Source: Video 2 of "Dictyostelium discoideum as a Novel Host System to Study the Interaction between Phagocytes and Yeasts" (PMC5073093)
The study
The authors co-cultivate the social amoeba Dictyostelium discoideum with apathogenic and pathogenic yeasts, to test which yeast and host factors affect their interaction.

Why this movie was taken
It is one of three time-lapse movies, each pairing the axenic amoeba strain AX2 with a different Saccharomyces cerevisiae strain (a laboratory strain, a patient bloodstream isolate, a baker's yeast). This one should show the bloodstream isolate RKI 07-0060. Yeast were added at about 3 per amoeba in AXoM medium (HL5 without glucose and maltose) in a 24-well plate at 22°C. Single panel, transmitted light, 20x objective, no fluorescent marker; the blue-violet tint reports nothing. One picture per minute for about 4–5 h; many frames in the file are repeats. No clock, labels or scale bar.

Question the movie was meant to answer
How do amoebae and yeast cells of this strain behave together over time, and are yeast cells taken up, and to what extent?

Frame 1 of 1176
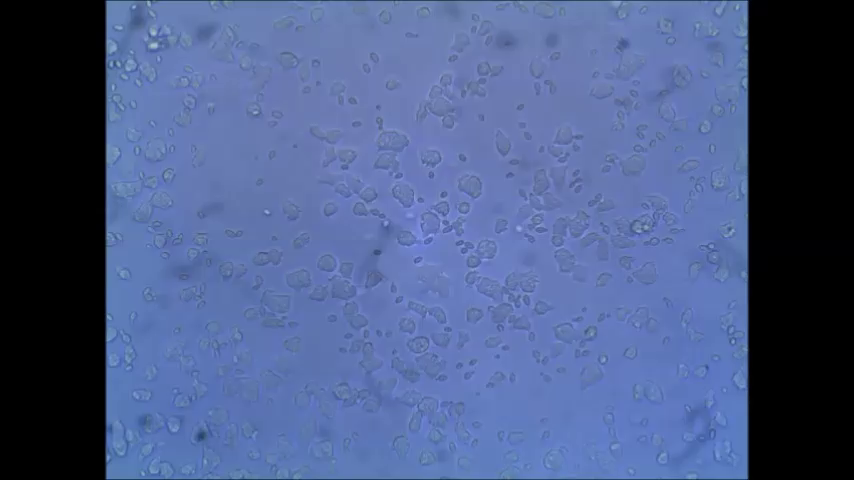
Two organisms share the well floor: crawling phagocytes and non-motile prey. The Dictyostelium AX2 amoebae are the larger, irregular cells, and the budding yeast are the small ovals with sharp outlines, many single and some in pairs that may be mother and bud. In the wild, amoebae live by eating microbes. From other work, surface contact triggers actin to push a cup of membrane around the particle, and the sealed phagosome then acidifies and receives digestive enzymes. AX2 also drinks medium by macropinocytosis, so it does not depend on the yeast for food. A yeast is a demanding meal, rigid and a sizeable fraction of the amoeba's own width, and a bud makes it harder to enclose. Leaving out glucose and maltose probably slows yeast growth, so that budding does not swamp uptake.

The amoebae look attached and active: many are spread thin and angular, with ruffled or pointed edges, while others are rounder. Most recognisable yeast still lie outside, some against amoebae, but contact in one still frame shows neither adhesion nor engulfment. Several amoebae hold rounded inclusions, which could be fluid vacuoles or yeast already eaten. The test is whether free yeast now disappear into amoebae, stay outside, or multiply.

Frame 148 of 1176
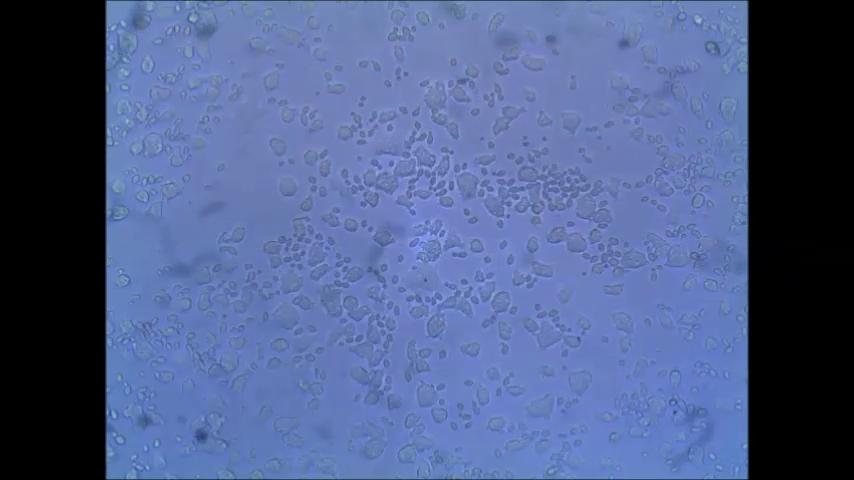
Yeast rain onto the well floor and are then swept into patches, while the crawling amoebae take up very little of them. In the first six to ten minutes, blurred yeast above the floor sharpen as they land and new singles appear away from any neighbour, roughly doubling the free yeast near the centre. Budding cannot work that fast, so this is settling. Over the rest of the roughly 38 minutes their number climbs more slowly, probably from late settling and the first buds. Above and beside the centre, scattered yeast become a crowded group of dozens. Yeast cannot crawl, so moving amoebae probably push or drag them there, perhaps helped by wall stickiness or slight fluid flow.

The uptake machinery works. At about ten minutes a broad, very thin amoeba near the centre reaches a dark particle smaller than a yeast and then carries it along as it crawls. Below and right of the centre, a yeast at an amoeba's edge seems to pass inside within about three minutes and remains for some ten more as a rimmed body. That is probably an engulfed yeast, though a vacuole is hard to exclude. Most amoebae only touch their prey, so supply outpaces uptake.

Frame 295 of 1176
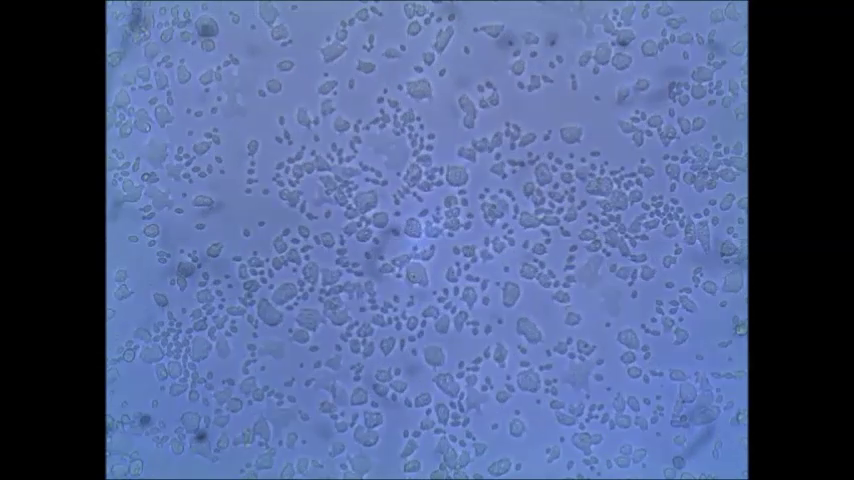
The yeast are multiplying while the amoebae break up their crowd, and at least one meal seems to be taken. Over about 40 minutes, free yeast in the central area become roughly 40% more numerous, and more of them form pairs and short chains where single ovals were common. Budding therefore probably contributes much of the rise, with late settling adding some. The dense patch above and beside the centre stays compact at first, then loosens once amoebae sit among its cells. Its loosening argues against strong wall-to-wall adhesion; pushing and dragging by amoebae probably did most of the mixing.

Above and right of the centre, an amoeba meets a pair of yeast at its edge. Within about four minutes the pair sits in a notch, the notch closes, and a dark body lies inside the cell, where it stays for some ten minutes. This looks like phagocytosis of a budded yeast, although a yeast resting on top cannot be fully excluded in a flat view. In other work Dictyostelium can swallow a budded yeast whole, sever it at the neck, or stall there and let go [PMC3022777]. Most contacts here end without enclosure, so a failed cup or weak attachment, not motility, is the likelier limit.

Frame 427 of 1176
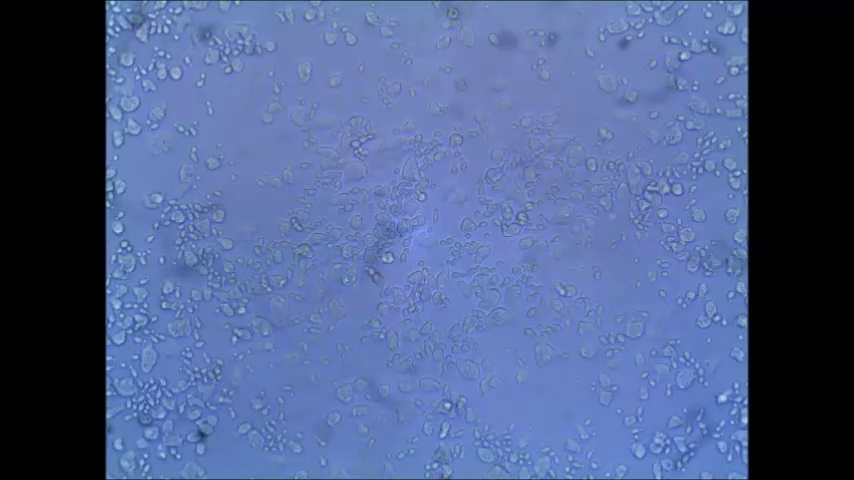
The standoff continues: the amoebae keep crawling and reshaping among yeast that stay mostly outside them. Over about 35 minutes, free yeast first remain spread among the central amoebae. Later, groups of them stand out toward the margins, many packed against one or a few amoebae, including one at the upper left where few yeast lay before. Moving amoebae probably sweep yeast into such groups, helped by weak, reversible contact or slight flow.

Near the centre, the thin amoeba carrying the dark particle draws in and becomes round. A few minutes later a heap of bright, raised bodies stands at the same spot for about nine minutes, with several amoebae around it, then settles back into ordinary amoebae and loose yeast. Cells piled on one another explain this better than a burst of feeding. Whether the round amoeba detached, broke up or was simply overrun cannot be seen.

The fainter centre is not a feeding burst either. Cell contrast changes abruptly across the whole field, which a focus shift explains, and small yeast remain discernible there afterward. Occasional uptake continues to be possible, but abundant free yeast at the margins, where they are clearest, argue against rapid clearance.

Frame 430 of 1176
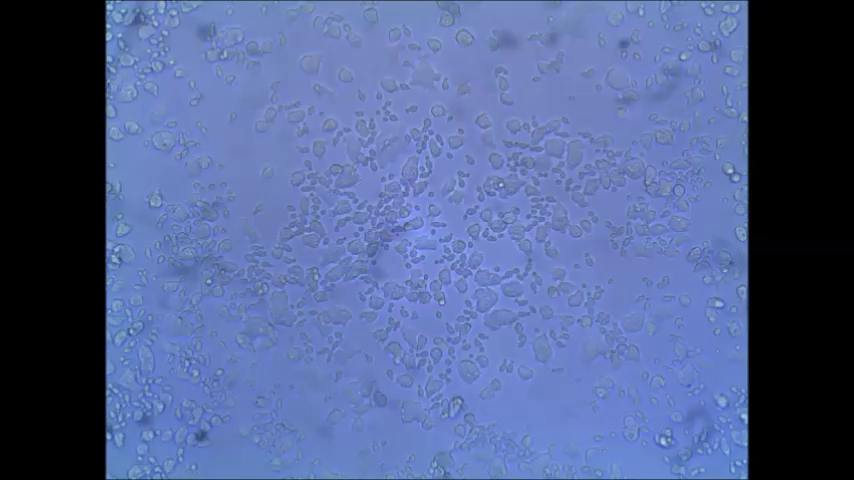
The yeast in the centre have not been cleared. They are still there by the dozens outside the amoebae, as small dark ovals singly, in pairs and in short rows. They become distinct in a single one-minute step along with the amoeba outlines while the margins blur, so this is a refocus and not new growth or arrival: even a fast budding cycle takes over an hour. It supports the earlier reading that the faint centre was not a feeding burst, though it cannot show whether a few yeast were eaten meanwhile.

Several larger amoebae keep nearly the same place and outline across the step, as expected over one minute. Others look displaced or reshaped, but the focus change makes crawling hard to separate from clearer edges. Many amoebae have yeast against their edges without visibly enclosing them, which fits contact being common and uptake limiting. The pairs and rows are probably buds still attached or daughters not yet separated, a bulky shape to enclose. One amoeba right of centre holds a bright rounded body, either swallowed yeast or a vacuole.

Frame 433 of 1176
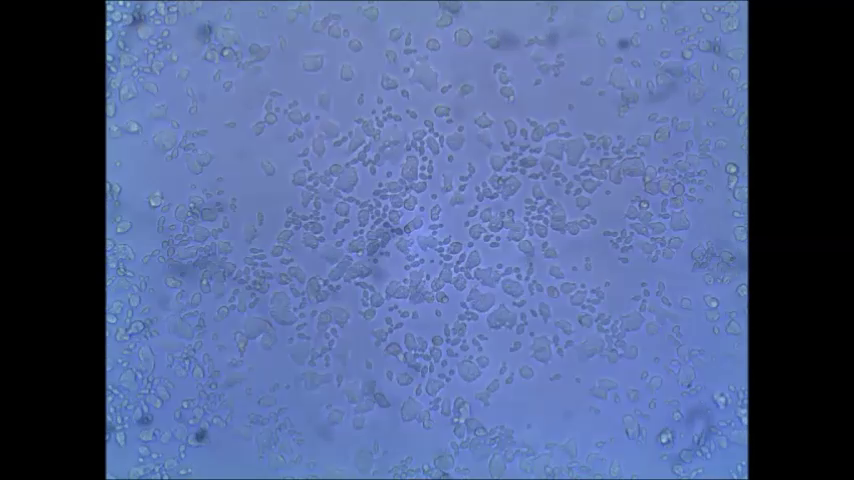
The amoebae are remodelling their edges within about a minute while the yeast around them stay uneaten. One amoeba below and right of centre changes from a smooth, elongated cell into a broader one with a ragged edge, and the star-shaped one near the top blunts its points without leaving its place. Actin turnover probably drives this, extending and withdrawing pseudopods or macropinocytic ruffles, so the cytoskeleton needed for a phagocytic cup is working. Yet the large amoeba above the centre still has yeast lined up beside it, with no cup visibly closing around them.

Yeast stand out more clearly in the centre, but sharper focus explains that better than division in so short a time. The bright body inside the amoeba right of centre has lost its shine, too quickly for digestion of a whole yeast; focus or movement is likelier, so its brightness was weak evidence of uptake.

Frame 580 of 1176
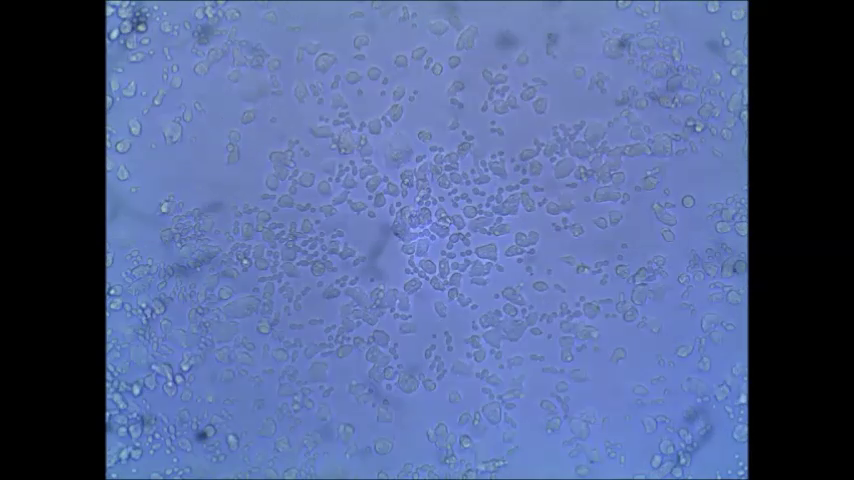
The amoebae keep rearranging their uneaten prey. Over about 39 minutes, the yeast rows above and left of the centre break up, while a compact patch lies farther left and amoebae crowd with yeast just above the centre. Because yeast cannot crawl, these shifts probably come from amoebae pushing or briefly dragging them, perhaps with slight flow. Groups that form and come apart like this suggest loose contact rather than firm adhesion.

The amoebae crowded at the centre are probably a chance gathering or held up among obstacles. Attraction to yeast products is possible, but no directed approach can be followed. They form no streams, and in peptone-rich medium starvation-driven aggregation is unlikely.

Free yeast reappear in abundance each time the centre comes back into focus, so its recurrent fading does not mark feeding. Bright bodies in some amoebae leave low-level uptake open, but I can follow no engulfment here, and a modest fall in yeast number could be missed.

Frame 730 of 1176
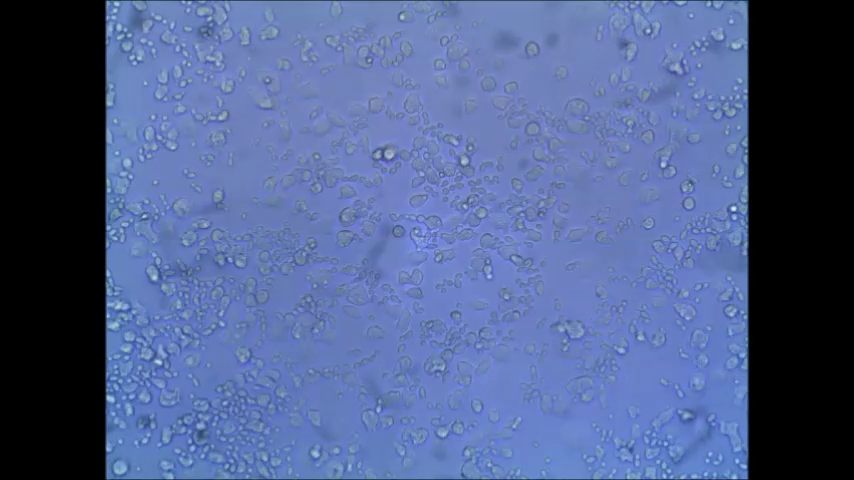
The amoebae that had crowded together at the centre have dispersed, leaving the yeast there in smaller clusters and short rows. Over about 40 minutes the amoebae keep reshuffling around them without building a larger aggregate, which favours a chance gathering over sustained attraction to yeast products.

Uptake still does not visibly deplete the prey. In the sharp views, free yeast are plentiful around the central amoebae, and many sit in pairs or short chains, far more often than at the start, so after more than three hours of co-culture they are probably still budding. Their present faintness is again focus. Dense groups now stand out toward the lower left; sweeping by amoebae and sharper focus at the margins prevent a local growth estimate there.

Several amoebae look rounder. Above and left of the centre, two bright round cells about the size of amoebae appear within a few minutes where flat amoebae lay. They are therefore probably amoebae that rounded up or rode over each other, and too large to be swallowed yeast. Division is possible, but I see no furrow or separation. No engulfment can be followed in this interval.

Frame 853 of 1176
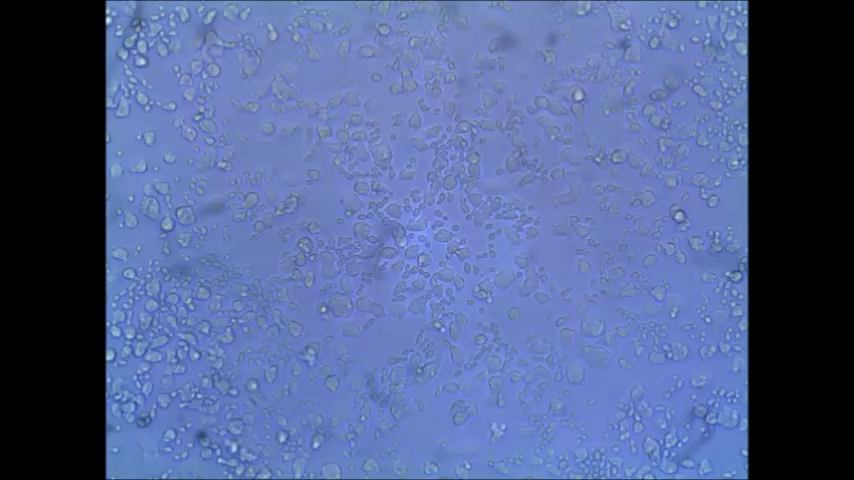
The yeast remain available but largely unconsumed, a little under four hours into the recording. Over about 33 minutes, the centre comes into focus several times, and each time dozens of free yeast lie there, many of them in pairs or short chains, with no obvious decline between the early and late sharp views. A modest loss could still be hidden if budding replaces eaten cells.

The amoebae keep changing shape and position, and the yeast groups change with them. A compact patch stands above and right of the centre in views spread over about twenty minutes; later a similar group lies nearer the centre, while a smaller one gathers left of it. Amoebae border these groups without clearing them. Sweeping into gaps between amoebae probably builds such patches, though local budding or mild wall stickiness could help hold them.

The bright pair above and left of the centre changes shape within minutes, but a raised cell stays at that spot for about twelve minutes, after which a round amoeba lies there on the floor. This fits rounded or raised amoebae resettling better than digestion of yeast. I can follow no complete engulfment here, so inefficient capture or cup closure remains a plausible limit.

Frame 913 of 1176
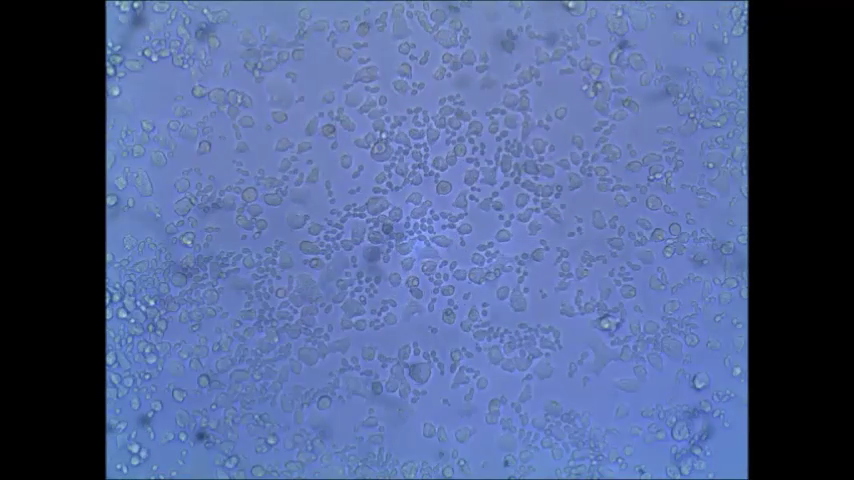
The yeast still hold their numbers while the amoebae reshuffle them. Over about 16 minutes, free yeast are plentiful in each sharp view of the centre, and many sit in pairs or short rows that are probably mothers with buds. They now crowd most densely above, right and left of the centre, with another loose group below and to the right. Pushing by amoebae probably made these groups, though budding may by now be replacing a few eaten cells.

One broad, flat amoeba above and left of the centre shows a rounded body with a distinct rim for the last four or five minutes. It is wider than a free yeast, so a fluid vacuole or another cell lying on top is likelier than a single swallowed yeast. Two amoebae below the centre hold yeast-sized rimmed or dark bodies, which are better candidates, but I cannot follow their entry. Just above the centre, another amoeba stays round and nearly stationary throughout the interval while its neighbours move. It could be preparing to divide or only weakly attached; no division is visible. Occasional uptake remains possible, but clearance does not.

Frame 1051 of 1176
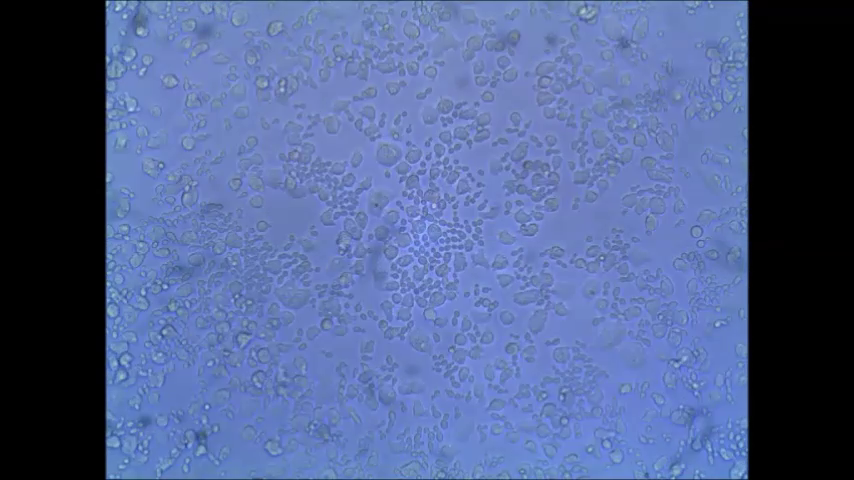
The yeast have gathered into one of the largest patches yet seen at the centre, and the amoebae beside and within it are not emptying it. Over about 37 minutes, the crowd above and right of the centre loosens. A broader group then appears just above the centre, and finally dozens of yeast sit at the centre itself, with others left of it. This is too fast for division alone, so amoebae probably herded most of them there, perhaps with slight flow; budding adds some.

Many yeast in the patch lie side by side with narrow gaps and in a single layer, which argues against strong flocculation, though it does not exclude weak stickiness. For the amoebae, this is dense prey at close range, yet I can follow no cup closure or engulfment here, so encounter rate is unlikely to be what limits uptake.

The round amoeba noted above the centre elongates within a few minutes and moves off without splitting, so its rounding did not lead to division. A broad, rounded amoeba above and left of the patch stays nearly in place late on; it may be flattened or multinucleate, but shows no clear swallowed yeast.

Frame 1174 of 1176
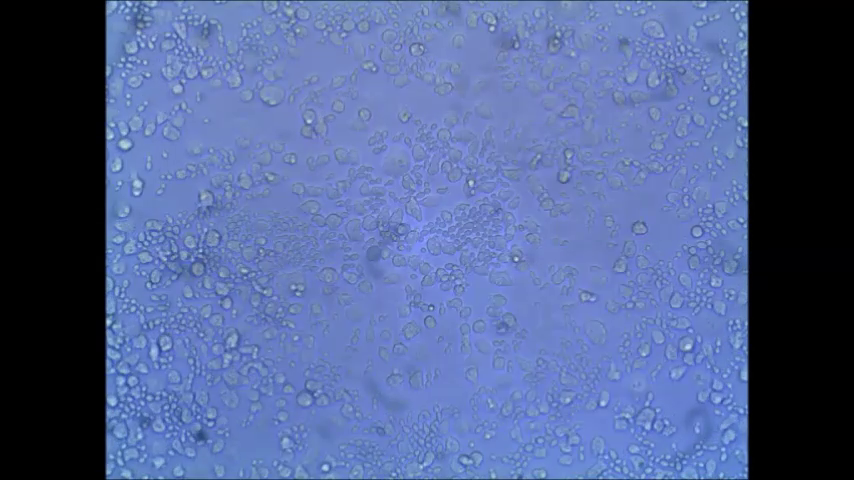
The co-culture ends much as it ran: mobile amoebae among abundant, largely uneaten yeast. Over about 32 minutes, the central patch first loosens, then a tighter one packs just right of the centre and lasts roughly the second half of the interval. Amoebae border it without opening or emptying it. Pushing from the sides probably compacted it. Its yeast nearly touch yet lie mostly in one layer, so mild wall stickiness or local budding may help hold it, while strong clumping is unlikely.

Just below the patch, a knot of small rounded bodies persists for about ten minutes. It could be yeast held on or inside an amoeba, or simply piled up; no entry is visible.

Dense yeast groups also stand at the margins, so over the whole movie prey was never scarce and amoebae never stopped moving. The few apparent uptakes early on show that these amoebae can enclose a particle, which leaves capture or cup closure as the likelier limit. Occasional uptake offset by budding fits what is seen; wholesale clearance does not.

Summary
Dictyostelium feeds by wrapping an actin-driven cup around a particle and sealing it into a phagosome. Here, motile AX2 amoebae repeatedly meet non-motile yeast, mostly push them about, and only occasionally appear to swallow one. At the start, amoebae are spread and angular among scattered single and paired yeast, and more yeast settle during the first ten minutes. By about 38 min yeast form a crowded group, which loosens over the next 40 min as amoebae move among its cells. At about 1.9 h (frame 427) and 2.6 h (frame 580), yeast are plentiful and keep being regrouped. By about 3.8 h (frame 853) many sit in pairs and chains, and at about 5.2 h (frame 1174) packed patches sit beside amoebae without being emptied.

Free yeast clearly become more numerous. By eye, one central area holds about 30 at the start, nearly 60 after ten minutes, about 135 at 80 min and about 190 near 4.9 h. The first doubling is settling; budding probably explains much of the later threefold rise. Regrouping makes these local figures rough. Times assume one new picture per minute.

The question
The movie answers partly. The amoebae and yeast coexist: amoebae crawl, touch and displace yeast, but do not clear them, so net uptake stays below growth and settling. Uptake does seem to occur. Around 65 min an amoeba above and right of the centre closes over a yeast pair within about four minutes and keeps a dark body inside for some ten more; another probable uptake occurs in the first 12 min. A thin amoeba also picks up a particle smaller than a yeast and carries it for over an hour. Only a few places could be followed minute by minute, so the total extent is not answered. Moderate uptake offset by budding remains possible.

The companion movies behave differently: there cells build raised clumps, very large by the end in one of them, whereas patches here stay mostly one cell deep. Which strain each file shows is inferred from file order, and focus and density differ, so this suggests rather than proves a strain effect.

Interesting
First, yeast increase although glucose and maltose were omitted. The isolate may use amino acids, peptides or stored carbohydrate. I am confident of the increase and fairly confident of budding. Counting yeast with and without amoebae, and following labelled mother walls, would separate growth, settling and loss.

Second, contact is common and enclosure rare. A bud neck is a known obstacle: Dictyostelium cups can stall there, sever the yeast or release it [PMC3022777]. Axenic strains lacking NF1 can ingest larger-than-normal particles [PMC4374526], so size alone may not explain it. Comparing unbudded and budded yeast with an actin reporter would test this.

Third, yeast form flat, closely packed patches that loosen and reform. Sweeping by amoebae, local budding or weak wall stickiness could build them. Yeast-only controls, inert beads and flocculin (FLO) deletions would test it.

Fourth, amoebae are flat and ruffled early but often compact and rounder in equally sharp late views. Weaker attachment, crowding, stress or yeast products could do this; one amoeba that stayed round for over a quarter of an hour did not divide. I have moderate confidence. Amoeba-only controls at fixed focus would help.

